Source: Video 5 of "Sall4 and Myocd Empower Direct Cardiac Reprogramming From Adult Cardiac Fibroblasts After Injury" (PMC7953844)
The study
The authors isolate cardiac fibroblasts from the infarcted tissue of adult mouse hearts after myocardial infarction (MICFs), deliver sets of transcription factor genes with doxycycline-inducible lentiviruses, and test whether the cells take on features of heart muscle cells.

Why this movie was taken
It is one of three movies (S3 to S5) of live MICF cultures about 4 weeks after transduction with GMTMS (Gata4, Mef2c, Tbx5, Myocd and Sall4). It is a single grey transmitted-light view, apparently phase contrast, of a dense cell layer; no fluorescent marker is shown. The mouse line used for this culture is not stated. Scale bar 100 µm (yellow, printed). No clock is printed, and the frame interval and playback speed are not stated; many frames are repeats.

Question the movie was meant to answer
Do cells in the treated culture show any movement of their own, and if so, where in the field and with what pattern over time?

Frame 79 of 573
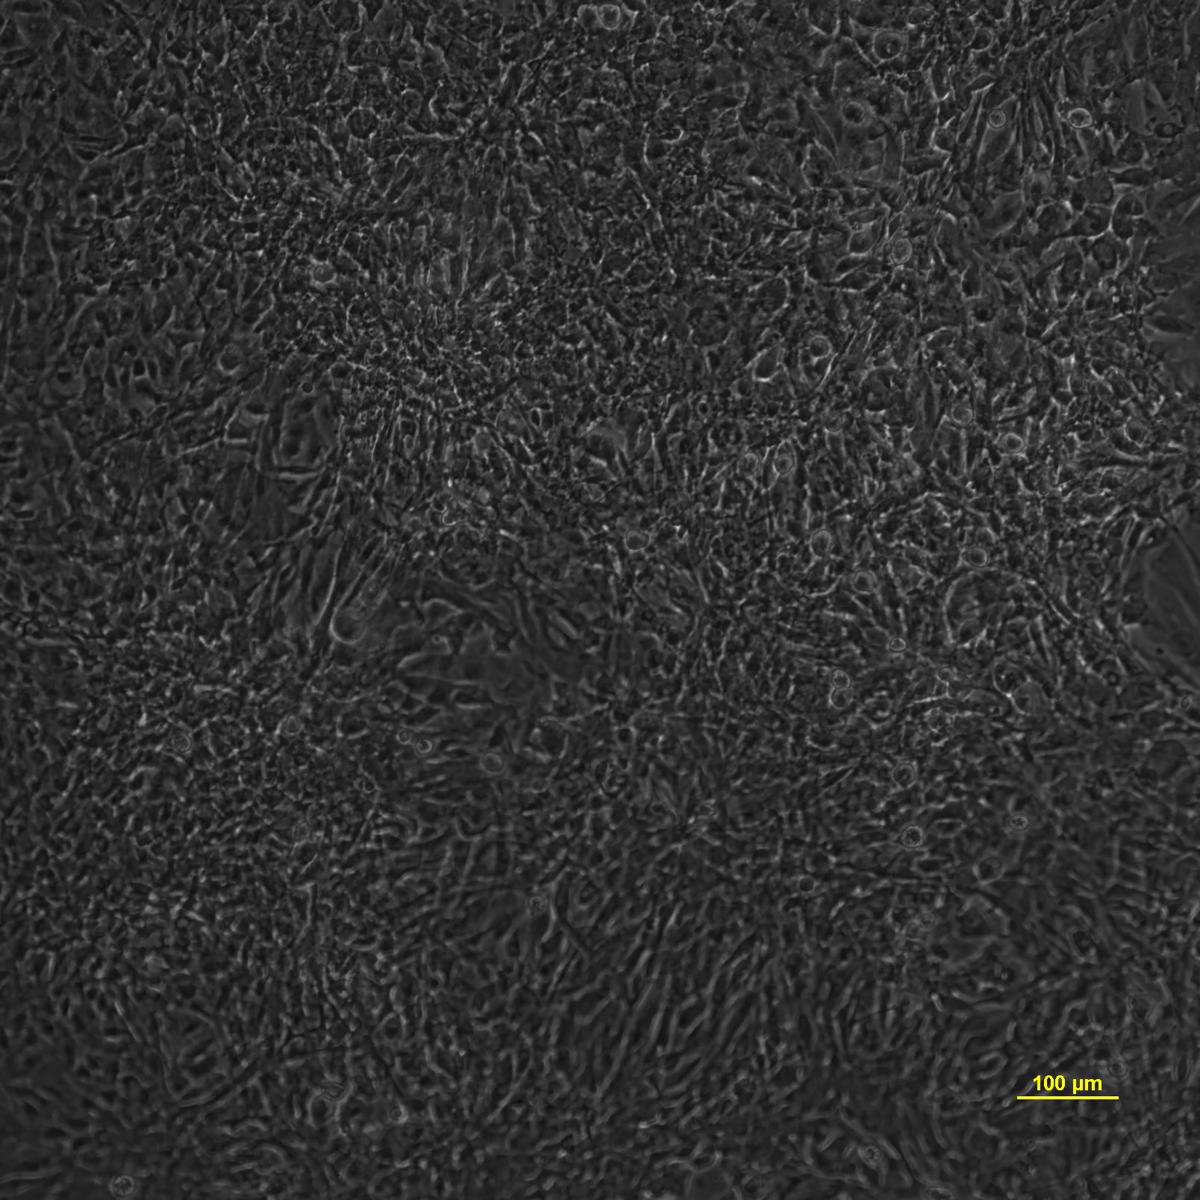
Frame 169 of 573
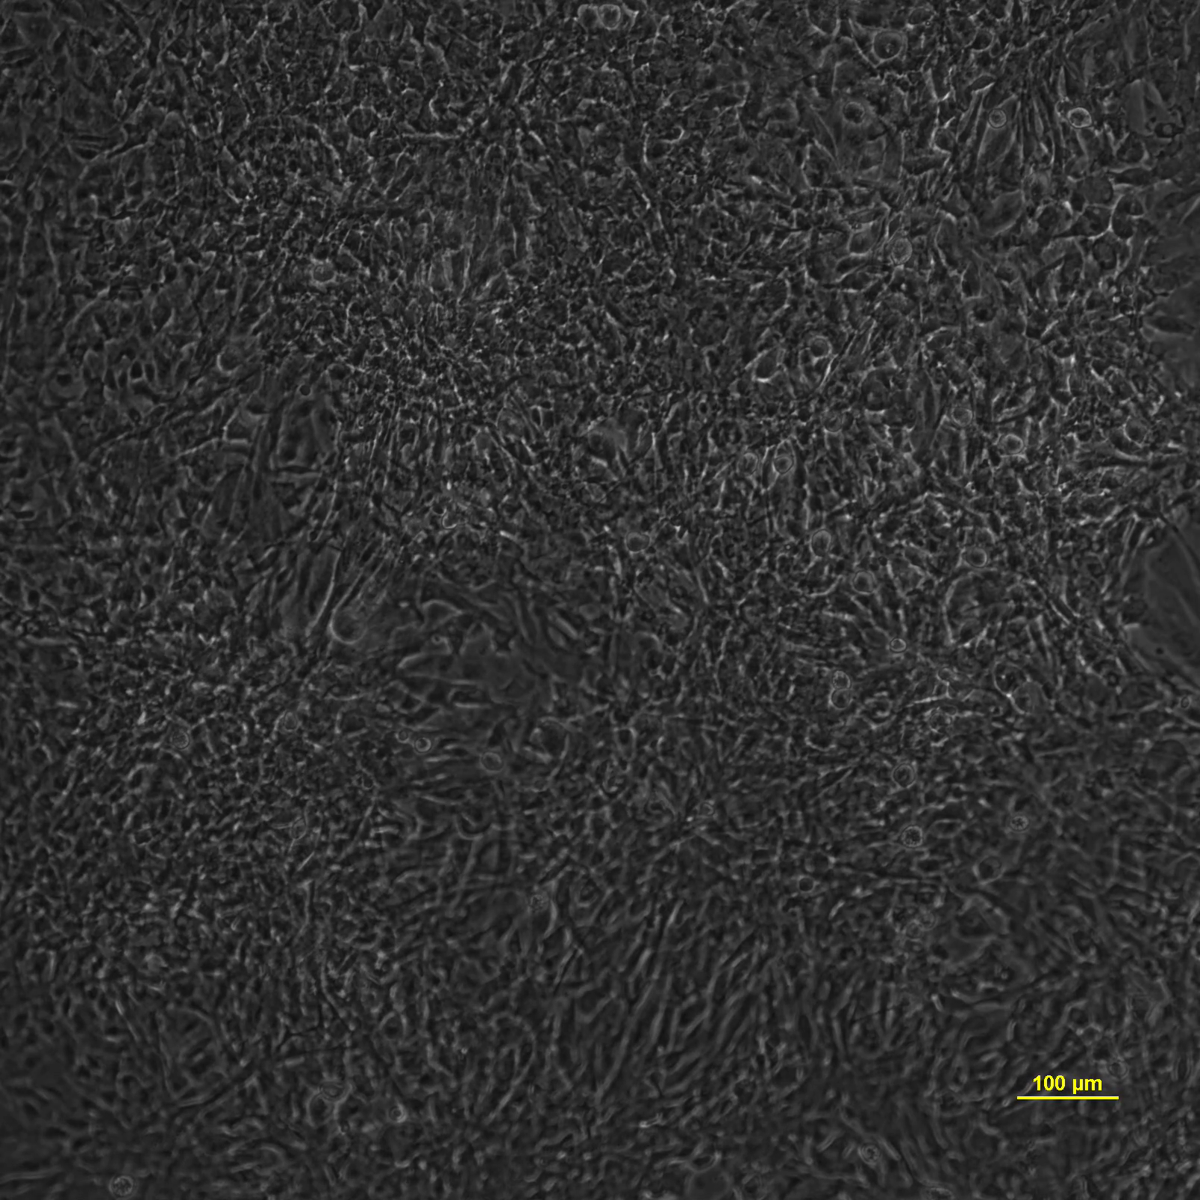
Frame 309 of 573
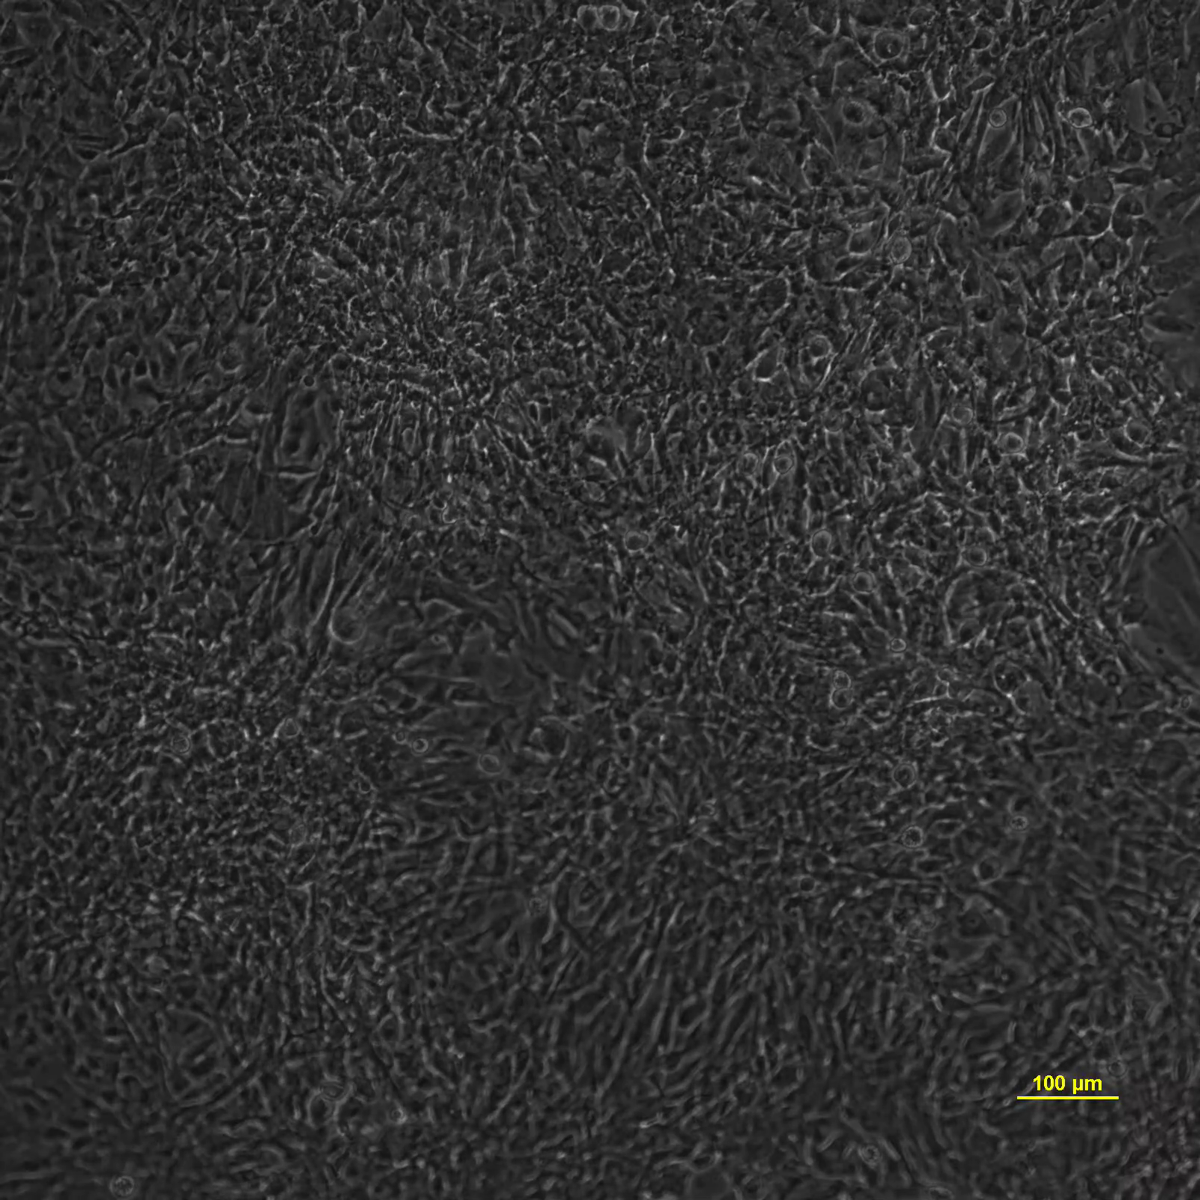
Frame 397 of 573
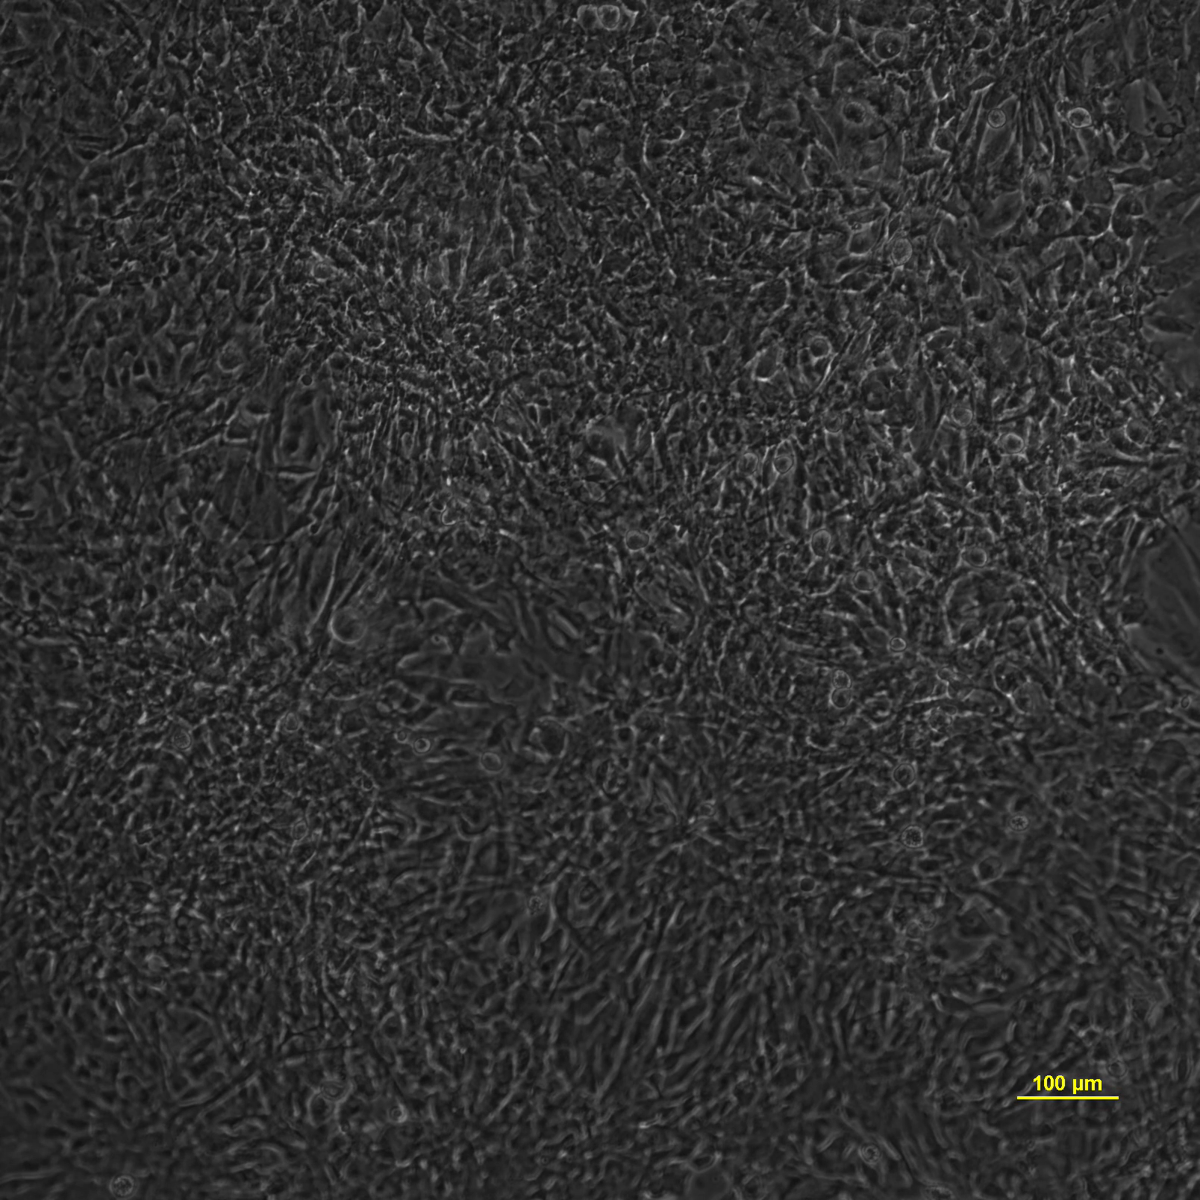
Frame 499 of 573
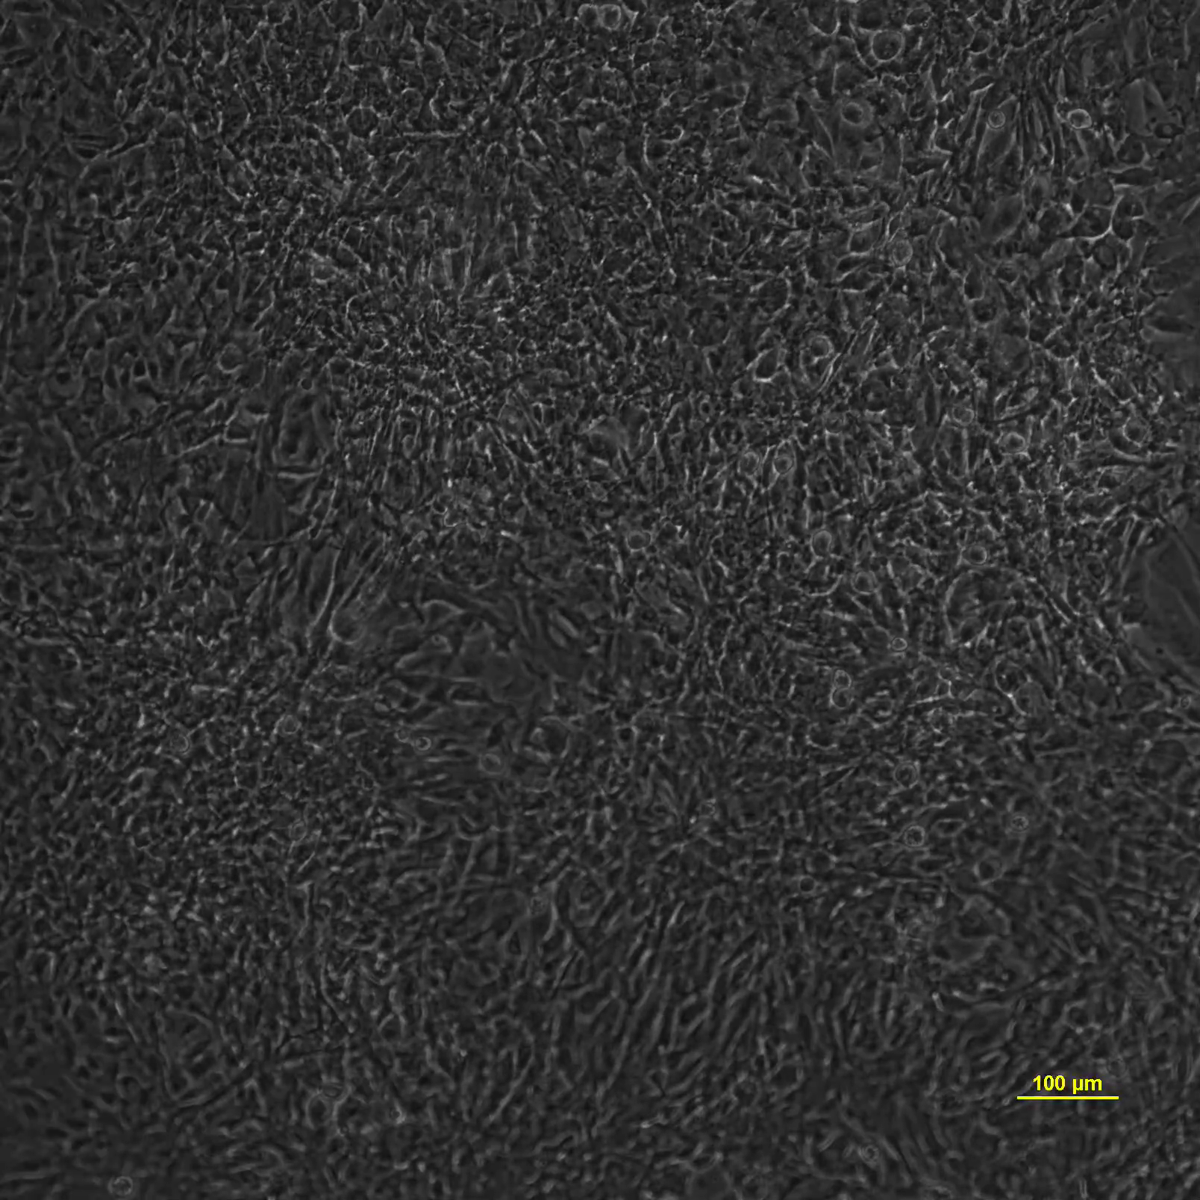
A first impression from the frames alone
The wave is much slower than normal cardiac conduction, and its contracted zone is shorter than the field. Seen: the margin-to-broad-cell delay over about 0.8 mm is 36-45 frames in the clearest waves. In the kymograph each pull beside the broad cells lasts only about 13-25 frames. One region has therefore largely relaxed before the other shortens, and speed times duration gives a contracted zone of roughly 0.3-0.5 mm. This ratio needs no clock. Inference: if a pull lasts 0.1-0.5 s, crossing takes about 0.15-1.7 s, or roughly 0.5-5 mm/s, well below ordinary cardiac conduction. Weak coupling through fibroblast-like cells could cause this. So could a slow intercellular calcium wave, which would need longer pulls. Held images of 6-12 frames limit precision.

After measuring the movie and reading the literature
Reprogrammed heart cells contract in slow waves
In one sheet of scar fibroblasts turned into heart-like cells, most beats cross the view as a slow travelling contraction, so the left side has relaxed by the time the upper right side is fully shortened.

Two tests the claim needs cannot be run: the movie has no clock, and there is no voltage map or gap-junction blocker. Absolute speed and cause are therefore untested.

Fibroblasts from infarcted mouse hearts, given five cardiac genes, beat after four weeks. The passages of the source paper that I read say only that many cells show strong beatings. The first reader claimed that each beat is a slow wave, with a contracted part shorter than the view. In this one field most of that holds.

The file has about 75 distinct images in 573 frames. Tracking displacement gives eight beats about 77 frames apart. In 6 of 7 beats with a visible start, shortening begins at the left or lower left, climbs, and crosses to the right; one beat starts from two places. Left precedes upper right in 7 of 7 beats, by 24-42 frames over 0.83 mm, while a typical place is contracted for about 15. At the upper-right peak the left is below a tenth of its maximum in 7 of 8 beats. Speed is 22-26 um per frame, giving a contracted band of about 0.3-0.45 mm in a 1.2 mm field.

The short band is not universal. Lower right stays contracted for 34-37 frames in every beat, upper right for 33-39 in two beats near the coarsely sampled stretch, and the centre is still partly contracted at the upper-right peak. Passive pull blurs all edges.

Shuffled images and a synthetic simultaneous beat give no lag, and the beat interval survives a near doubling of image spacing, so aliasing is excluded. Movie S3, another GMTMS field, is mixed: an ordered average lag, but left leads right in only 3 of 7 beats. Calcium movie S6 shows no lag. There is no untreated movie.

If contraction lasts 0.1-0.5 s, speed is about 0.7-4 mm/s. Reaching 20 cm/s, as in rat monolayers, would need contractions of about 2 ms. So the wave is slower than ordinary conduction whatever the clock.

Weak or sparse coupling among immature cells is the best explanation, by inference; a calcium or stretch relay or loosely linked pacemakers remain possible. Sheets with 70% non-conducting cells still run at several cm/s. The nearest precedent is an HL-1 clone at 4 mm/s. What remains new is one reprogrammed field showing this slow behaviour; I found no published speed for such cells in a limited search.

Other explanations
1. Intercellular calcium wave or stretch-triggered relay, about 18%. For: slow. Against: inferred speed is probably above usual intercellular calcium waves (general knowledge, not tested); S6 pixels in step. Not excluded.
2. Several local pacemakers, loosely entrained, about 15%. For: two foci at frame 302 (1 of 7 beats); S3 order reverses in 2 of 7 beats. Against: left precedes upper right in 7 of 7 beats and the lag gradient is smooth, R2 0.81.
3. Aliasing, repeated frames or compression, under 2%. Against: intervals of 84 and 72 frames in the 12-frame-hold stretch match 66-85 elsewhere; nulls give no lag.
4. Re-entry: no phase singularity in the field; a circuit outside the view is untested.
5. Passive pull from one patch: contributes, blurs the zone, but should not create a 24-42 frame delay (inference).
6. Simultaneous excitation with delayed mechanics: would need smoothly varying latency of about two contraction durations; unlikely, but only voltage mapping can exclude it.

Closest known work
NEAREST, opened: PMC3938655. HL-1 clone 2 conducts at 4+/-1 mm/s, clones 3 and 6 at 29 and 41 mm/s; coupling is the main determinant. Same: very slow spread in a beating cardiac-like sheet. Differs: a cell line, measured electrically. LEFT AS NEW: only that a GMTMS-reprogrammed infarct-fibroblast sheet (one field) shows a similarly slow mechanical wave.
Also opened: PMC6438583: rat monolayers 10-14 cm/s, about half at 70% non-conducting cells; same sparse-myocyte setting, far faster. PMC3123623: fibroblasts between myocytes cut velocity from 1.3 to 0.08 m/s; same proposed cause, faster. PMC3564921: myofibroblasts made excitable with Nav1.5, Kir2.1 and Cx43 conduct at about 20 cm/s; not reprogrammed, fast.
Abstracts only: PMC7904933, PMC5081362, myofibroblasts slow conduction; PMC5059139, asynchronous calcium oscillations before the first mouse heartbeat.
No paper measuring wave speed in directly reprogrammed cardiomyocytes was found; the search covers open titles and abstracts only.

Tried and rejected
Raw frame differencing was contaminated by compression keyframes every 30 frames, so image updates were listed by hand from their spacing. Re-entry in the field: no singularity. Aliasing: interval unchanged under two sampling spacings. First S6 lag was dominated by falling baseline, then detrended. Edge-of-range lags in the lower-left corner were dropped. My first draft said S3 runs left to right in most beats; rechecking a check gives 3 of 7, so that support is narrowed.

